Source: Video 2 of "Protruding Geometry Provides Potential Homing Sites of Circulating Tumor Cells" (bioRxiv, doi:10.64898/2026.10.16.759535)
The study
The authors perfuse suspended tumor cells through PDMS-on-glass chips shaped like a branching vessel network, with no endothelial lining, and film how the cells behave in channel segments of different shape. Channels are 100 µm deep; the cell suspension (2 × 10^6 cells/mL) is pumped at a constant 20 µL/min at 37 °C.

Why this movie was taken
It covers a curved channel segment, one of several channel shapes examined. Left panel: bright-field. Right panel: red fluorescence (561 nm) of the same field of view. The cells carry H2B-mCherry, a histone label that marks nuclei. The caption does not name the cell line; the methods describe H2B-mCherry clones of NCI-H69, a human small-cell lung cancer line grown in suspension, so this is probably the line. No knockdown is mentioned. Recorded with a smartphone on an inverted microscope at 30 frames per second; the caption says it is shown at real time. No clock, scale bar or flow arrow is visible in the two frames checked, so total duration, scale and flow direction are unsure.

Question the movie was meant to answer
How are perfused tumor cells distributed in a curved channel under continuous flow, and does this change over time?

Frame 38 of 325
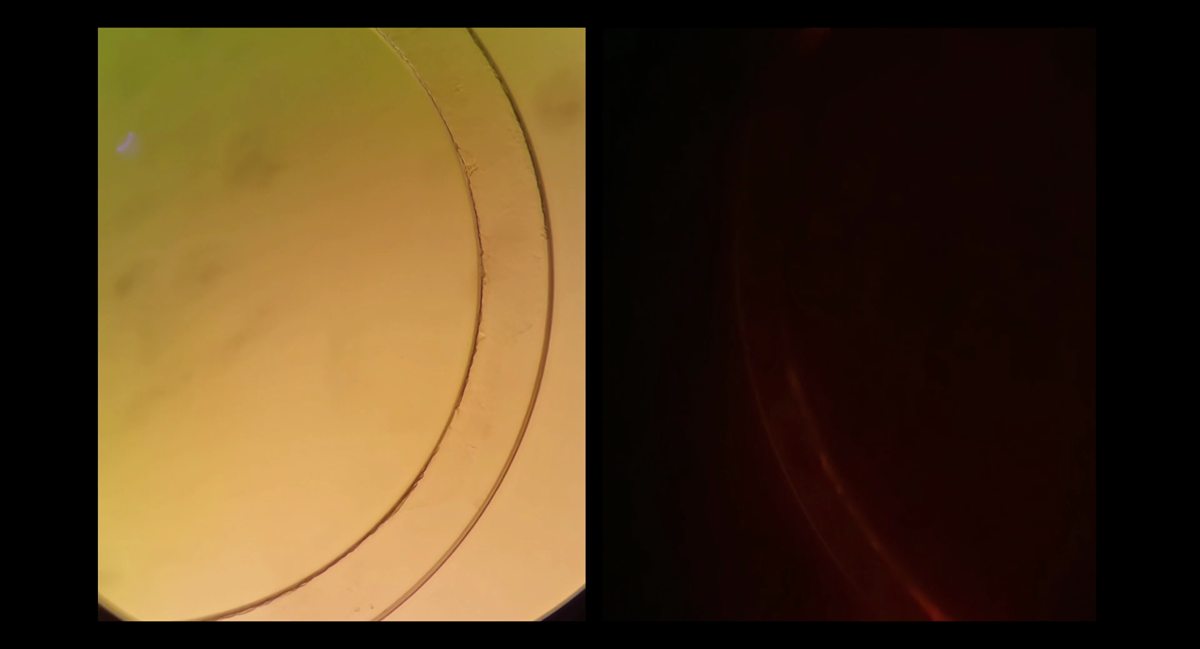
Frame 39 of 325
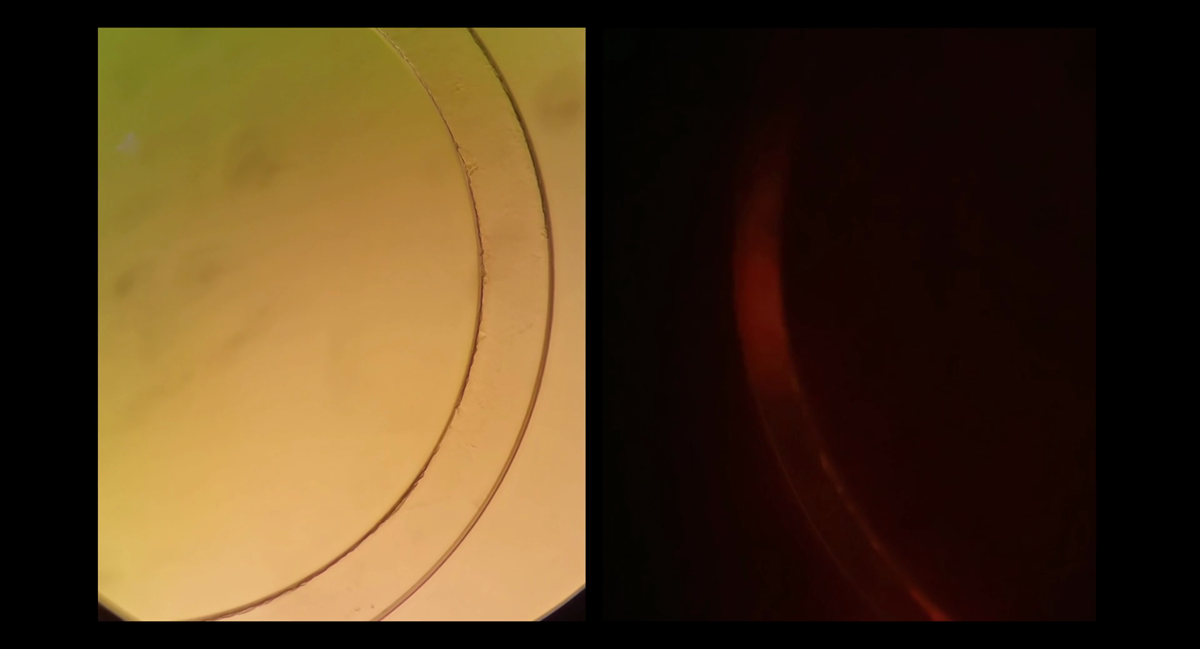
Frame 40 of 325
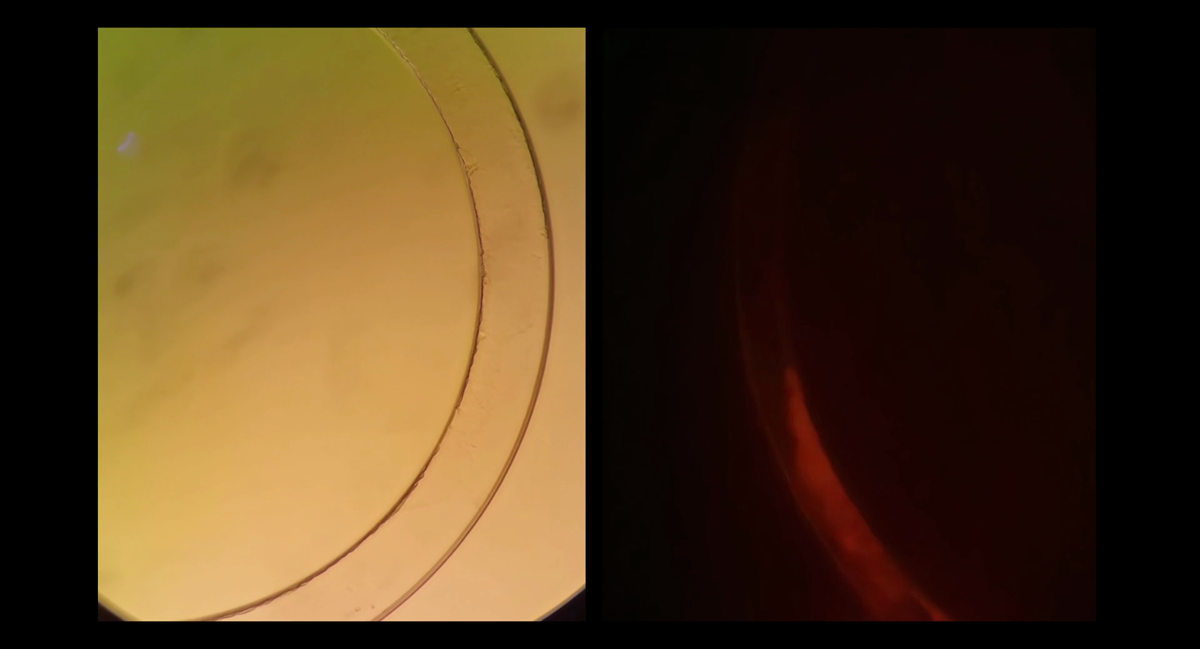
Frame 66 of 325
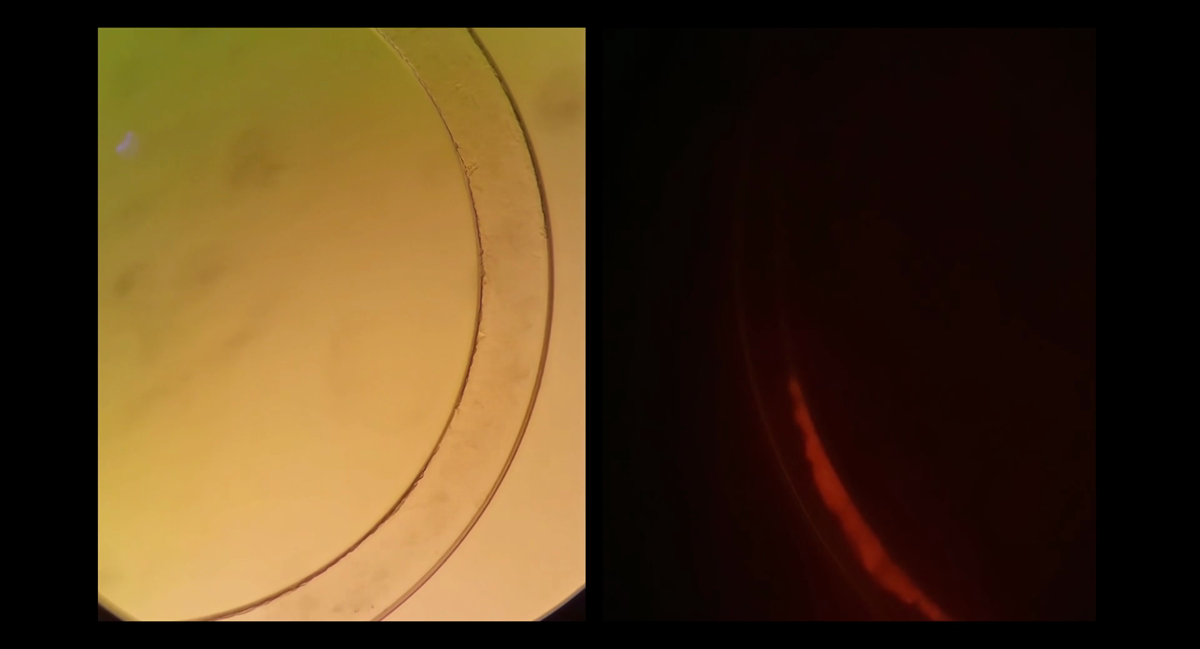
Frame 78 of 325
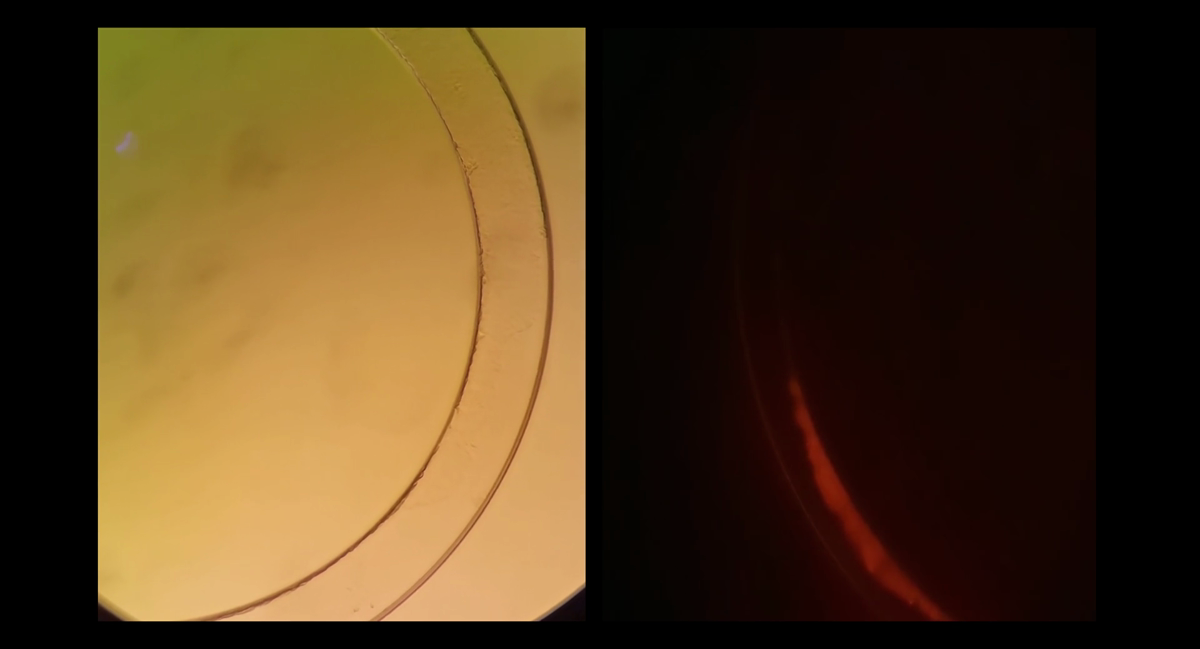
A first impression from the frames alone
A lumen-filling group becomes one-sided by losing its outer part while its inner-wall part stays. Seen: the H2B-mCherry group spans the lumen in frame 39, fills most of the lower lumen with a tapered inner-side tip in frame 40, and by frame 47 is a narrow band on the inner wall with the outer lumen open. Most of the area loss is in the first 0.1 s at the stated rate. Inference: the inner-wall bias may arise from selective removal of outer cells and not from selective arrival on the inner side. That is unexpected, because in slow laminar bends shear tends to be higher at the inner wall. A jump or edit between frames 39 and 40 could join two separate events, and compaction could mimic loss.

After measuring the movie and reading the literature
Lumen-wide tumor-cell slug leaves one-sided inner band
In a curved channel, all three band-forming arrivals of tumor cells seen ended one-sided on the inner wall, and in two of them cells crossed the whole channel just before, but the movie cannot show whether the outer cells never stopped or stopped briefly and were then lost.

What cannot be settled comes first. Whether the outermost cells ever stop could not be read from this movie: the outer zone of frame 40 matches frame 41 no better than background does (r 0.44, floor 0.33). No straight segment, reversed flow or uncut high-speed film is available.

What is seen is a fast change in shape. A labelled group enters in frame 38, spans the lumen as a blurred streak in 39, and in 40 lies downstream, already biased inward. Its outer edge moves from 0.73 of the channel width to 0.53 by frame 43 and 0.39 by 119; 58% of the area loss takes three frames. No cut was found here, though the same test finds one in the bright-field panel at frame 79.

Three band-forming arrivals can be counted: one in fluorescence and two in bright field, from panels that are not synchronous. All three end one-sided on the inner wall. A lumen-wide streak precedes two of three (frames 39, 322). In the third (130) the band is sharp and one-sided at first sight, with only faint streaks the frame before. From 322 to 323 the outer quarter empties (occupancy 0.80 to 0.04) and the band thickens; in 324 another group passes in the outer lumen and the band hardly changes.

This favors retention of the inner part on arrival, about 50%, and supports half of the first inference: delivery need not be confined to the inner side. But measurements also speak against the simple version. In frame 40 cells out to 0.65 of the width are already nearly stopped, the mid zone creeping about twice as far as the inner one, and that zone then empties. Some loss or inward shift after slowing is therefore real, and shear stripping keeps 27%. Compaction is weak: most of the inner signal gain matches a background rise. Passage alone is not enough: at least three clumps cross in frames 1-5 and none leaves a band. New cells in 323 join an existing band, not bare wall.

The cause is untested. Inner-wall bias itself is reported by the paper (Figs 2E, 3D, 3F) and known for leukocyte-like cells (PMC6107195) and simulated tumor cells (PMC11163055). What is left is the order of events in under a second, which the paper's 'progressive' accumulation does not describe. Three arrivals, one in fluorescence, with unverified frame rate, justify a low score.

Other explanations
1. A nearly stopped group loses its outer part to shear (first reader), about 27%. For: mid-channel pattern matches from 40 to 41 (r 0.88), with mid creeping twice as far as inner; mid and outer signal fall fast. Against: 0 of 2 bright-field arrivals shows a sharp lumen-wide plug.
2. Compaction mimics loss, about 13% as main cause. For: inner signal rises as mid and outer fall; edge moves inward. Against: about two thirds of the inner rise fits the background rise; less blur would also raise it.
3. A cut joins different groups, about 5%. Against: entry at top (38), mid-field (39), lower (40), background shift 0.2 px or less. For: the left panel has a real cut at 78/79 (change 7.6, right panel 0.16), so the file was edited; the leading edge advanced roughly 390 px, about 9 channel widths, from 38 to 39 (read), faster than the stated flow predicts, so a surge, missing frame or wrong playback rate is possible.
4. Bleaching, focus or gain, about 5%: unlikely in the fast phase, partly responsible after frame 50.

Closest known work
Nearest: PMC6107195 (opened, passages). Leukocyte-like NB4 cells in an endothelialised 180-degree curve; hydrodynamic forces biased adhesion to the inner wall. Same: inner-wall bias of suspended cells. Differs: endothelium, Dean flow, endpoint adhesion.
PMC11163055 (opened, passages): simulated tumor cells adhere more at the high-shear inner wall and slow there; so the bias is not unexpected. Differs: computed cells, 20 um vessels.
PMC7808575 (not opened): shear linked to tumor-cell cluster disaggregation. PMC4538384 (not opened): bacterial flocs attach and are sheared within a second; analogy only.
Left as new: only the sub-second order of events, lumen-wide transit then a one-sided band, in 2 of 3 arrivals. Not found in 6 searches of the open literature.

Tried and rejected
Splice at 38-40: not found, while the same test finds the left cut at 78/79. Duplicate frames: none (33). Frame-difference spikes every 60 frames look like key frames and miss 39-40 (7). Roughness along the flow (33) and zone correlation (39) as tests of motion in the outer zone of frame 40: both inconclusive. My first claim that the outer cells simply pass by was narrowed, because a check shows the mid zone nearly stopped. My claim that inner gain shows compaction was weakened by the background rise (39). Scan for other transits: in fluorescence frame 39 is the only strong one among frames 2-118 (29.8; next 0.34); in bright field 322-324 dominate (39). Time-pairing of panels rejected.

